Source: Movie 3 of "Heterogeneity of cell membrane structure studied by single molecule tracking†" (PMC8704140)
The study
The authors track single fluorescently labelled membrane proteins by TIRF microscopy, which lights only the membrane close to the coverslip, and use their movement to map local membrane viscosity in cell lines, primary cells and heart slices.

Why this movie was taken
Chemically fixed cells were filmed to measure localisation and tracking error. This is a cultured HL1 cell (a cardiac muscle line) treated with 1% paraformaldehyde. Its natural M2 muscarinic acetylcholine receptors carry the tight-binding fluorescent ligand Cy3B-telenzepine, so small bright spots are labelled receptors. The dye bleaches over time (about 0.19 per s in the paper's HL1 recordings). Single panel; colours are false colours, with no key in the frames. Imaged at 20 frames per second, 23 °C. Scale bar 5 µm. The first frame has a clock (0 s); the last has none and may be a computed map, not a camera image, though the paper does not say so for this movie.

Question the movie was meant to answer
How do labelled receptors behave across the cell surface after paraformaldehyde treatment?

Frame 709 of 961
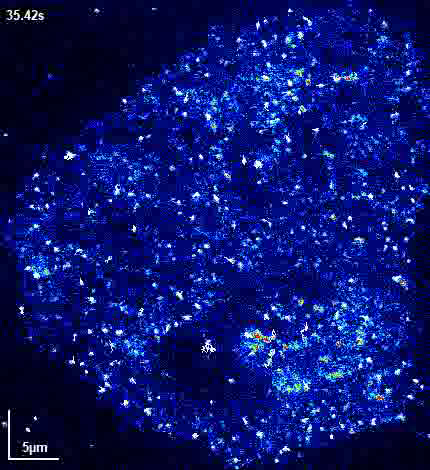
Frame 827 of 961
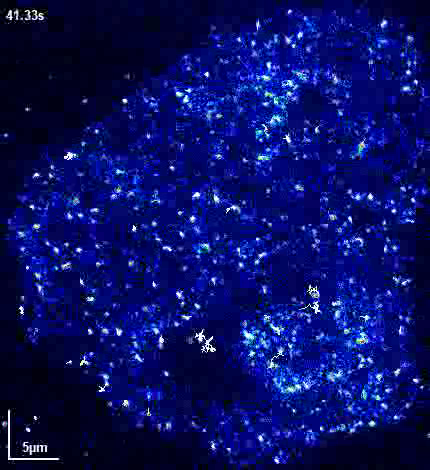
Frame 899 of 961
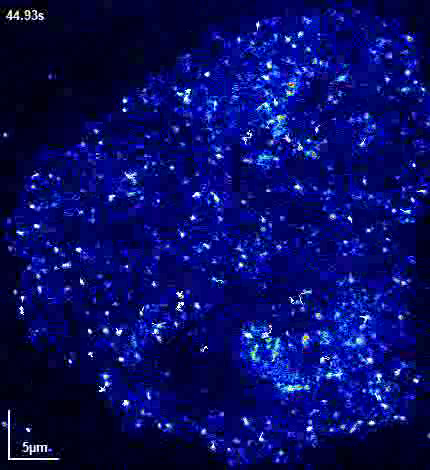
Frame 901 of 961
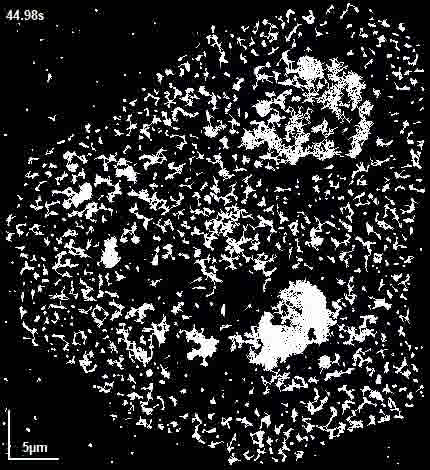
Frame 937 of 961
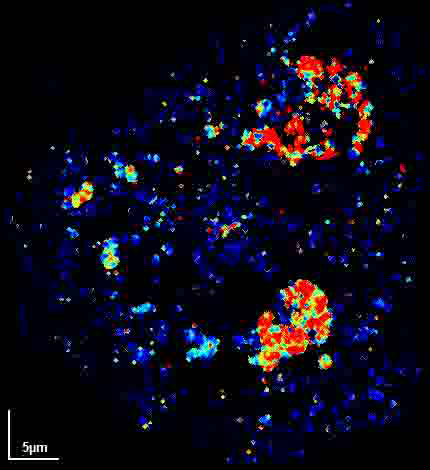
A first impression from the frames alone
After fixation, mobile receptors occupy sharply bounded domains instead of being scattered among tethered ones. Seen: both maps change abruptly, over roughly a micrometre or less, from short separate tracks to filled, high-scoring membrane, and live traces wander mainly in the same places. Inference: if each receptor escaped crosslinking by chance, mobile and tethered receptors should be intermixed. Sharp domains suggest that the whole local membrane lacks tethers, for example aldehyde blisters or sheets detached from the cortex. Each large domain also spans a label-rich part and a dimmer part, which would fit a sheet or dome partly lifted out of the TIRF field. The map has no key, and false links could fill crowded areas.

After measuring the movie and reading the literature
Unfixed islands of moving receptors in fixed cell
In one formaldehyde-treated heart-muscle cell most receptors stopped moving, but in three large patches most kept moving; this is real, and the authors already report it as a fixation artefact.

What cannot be settled comes first: this is one fixed cell, no other fixed-cell movie exists, and nothing here shows why patches stayed fluid. 

The observation itself is real, and it is the paper's own. After 1% paraformaldehyde most M2 receptors on this HL1 cell are frozen, while three large membrane patches keep mostly mobile receptors. The first reader relied on two computed still maps, so I used camera frames from before any tracks were drawn. If receptors are fixed, averaged images seconds apart should match. Outside the patches the match is about 0.80; in the three large patches it is 0.28, 0.47 and 0.38, below all 40 random discs elsewhere (lowest 0.73). Spots still in place after 3 s, above chance, are 0.04-0.05 in 3 of 3 large patches and 0.39 outside. Live HL1 and a simulation behave as mobile, simulated immobile bleaching spots as fixed. No linking is involved, and a brighter crowded band nearby is quiet in the map, so false links do not explain it. 

Some measurements narrow the claim. Spots are detected less well inside patches; allowing for that, the stationary share there could reach about 40% of the outside level, so mobile receptors dominate but are not alone. Patches are less mobile by this measure than a live cell (0.40 against 0.20). Only 3 of 9 small map domains are clearly mobile. The lower patch has a border under 2 µm wide; the upper one is graded, contains an immobile islet, and extends well beyond the map's outline. 

The interpretation splits. Regional rather than molecule-by-molecule escape from crosslinking is supported for the large patches. A blister or detached sheet is untested. Dimming gives no consistent sign of a lifted dome. Islands faster than live membrane would favour lost cortical tethers, as in formaldehyde-induced vesicles (PMC5579168), and Fig. 1C(vi) looks that way. But its points are about 0.03 s apart, while the movie clock and Fig. S3A use 0.05 s, so those rates may be inflated, and my own diffusion estimates failed. 

The source reports the islands in text and legend, plots them in Fig. 1C, and blames membrane sealed off from fixative. Residual mobility after paraformaldehyde alone is also known (PMC5051640). Nothing biologically new remains beyond per-patch numbers; the cause of the islands is open.

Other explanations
(a) Blister or sheet detached from the cortex, about 25%. For: PFA/DTT vesicles lacking cortex carry receptors 4-5 times faster than plasma membrane (PMC5579168); Fig. 1C(vi) red curves exceed live HL1; island map median near 0.27 µm2/s against live mean 0.112. Against: Fig. 1C(vi) points are about 0.03 s apart, whereas the movie clock and Fig. S3A's fixed-cell points are 0.05 s apart, so those plotted rates may be up to 1.7 times too high; some stationary spots remain inside; my absolute D failed. 
(b) Dome lifted out of TIRF: not supported for the lower domain (brightness kept from 2.5 to 24 s 0.56 against 0.54 outside; the two upper outlines 0.74 and 0.55, inconsistent; display values nonlinear). 
(c) False links in crowded label: under 2%. The brighter band beside the lower domain is only 4% coloured; linking-free tests agree; simulated immobile bleaching spots give 0.72, D=0.02 gives 0.13. 
(d) Independent escape of single receptors: against it, all three large domains lie outside all 40 control discs; it could still account for small specks. 
(e) Slow local fixation that later completes: not excluded.

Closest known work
Nearest: PMC8704140 (opened), the same cell and the same finding. PMC5051640 (opened in passages): LYVE-1 after 1% PFA alone >70% mobile by FRAP, abolished with glutaraldehyde; a population value, no bounded islands in the passages read. PMC6460894 (opened in passages): 4% PFA immobilises 97% of a transmembrane probe, about a third of GPI-anchored protein stays mobile; depends on molecule, not place. PMC5579168 (opened in passages): faster receptors in cortex-free PFA/DTT vesicles; different preparation. Tanaka et al. 2010: not opened, known through these. Left as new: only per-island numbers and the frame-interval mismatch; no new biology.

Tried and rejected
Pixel autocorrelation after 10 s detrending separated domains poorly (lag 1: 0.43 in, 0.33 out). Fourier-space correlation gave non-zero D outside the domains (0.07-0.28 at the higher spatial frequencies) and 0.26-0.33 for a simulated 0.2, so not used. Spot-pair fits recovered the simulation (0.201) but hit bounds in the fixed and live cells; second moments went negative in several cases. My earlier wording 'almost all label moves' is withdrawn: the per-domain test gives a stationary minority of uncertain size. Lifted dome: no consistent brightness difference. Searches for bounded mobile islands in fixed cells found no other report.

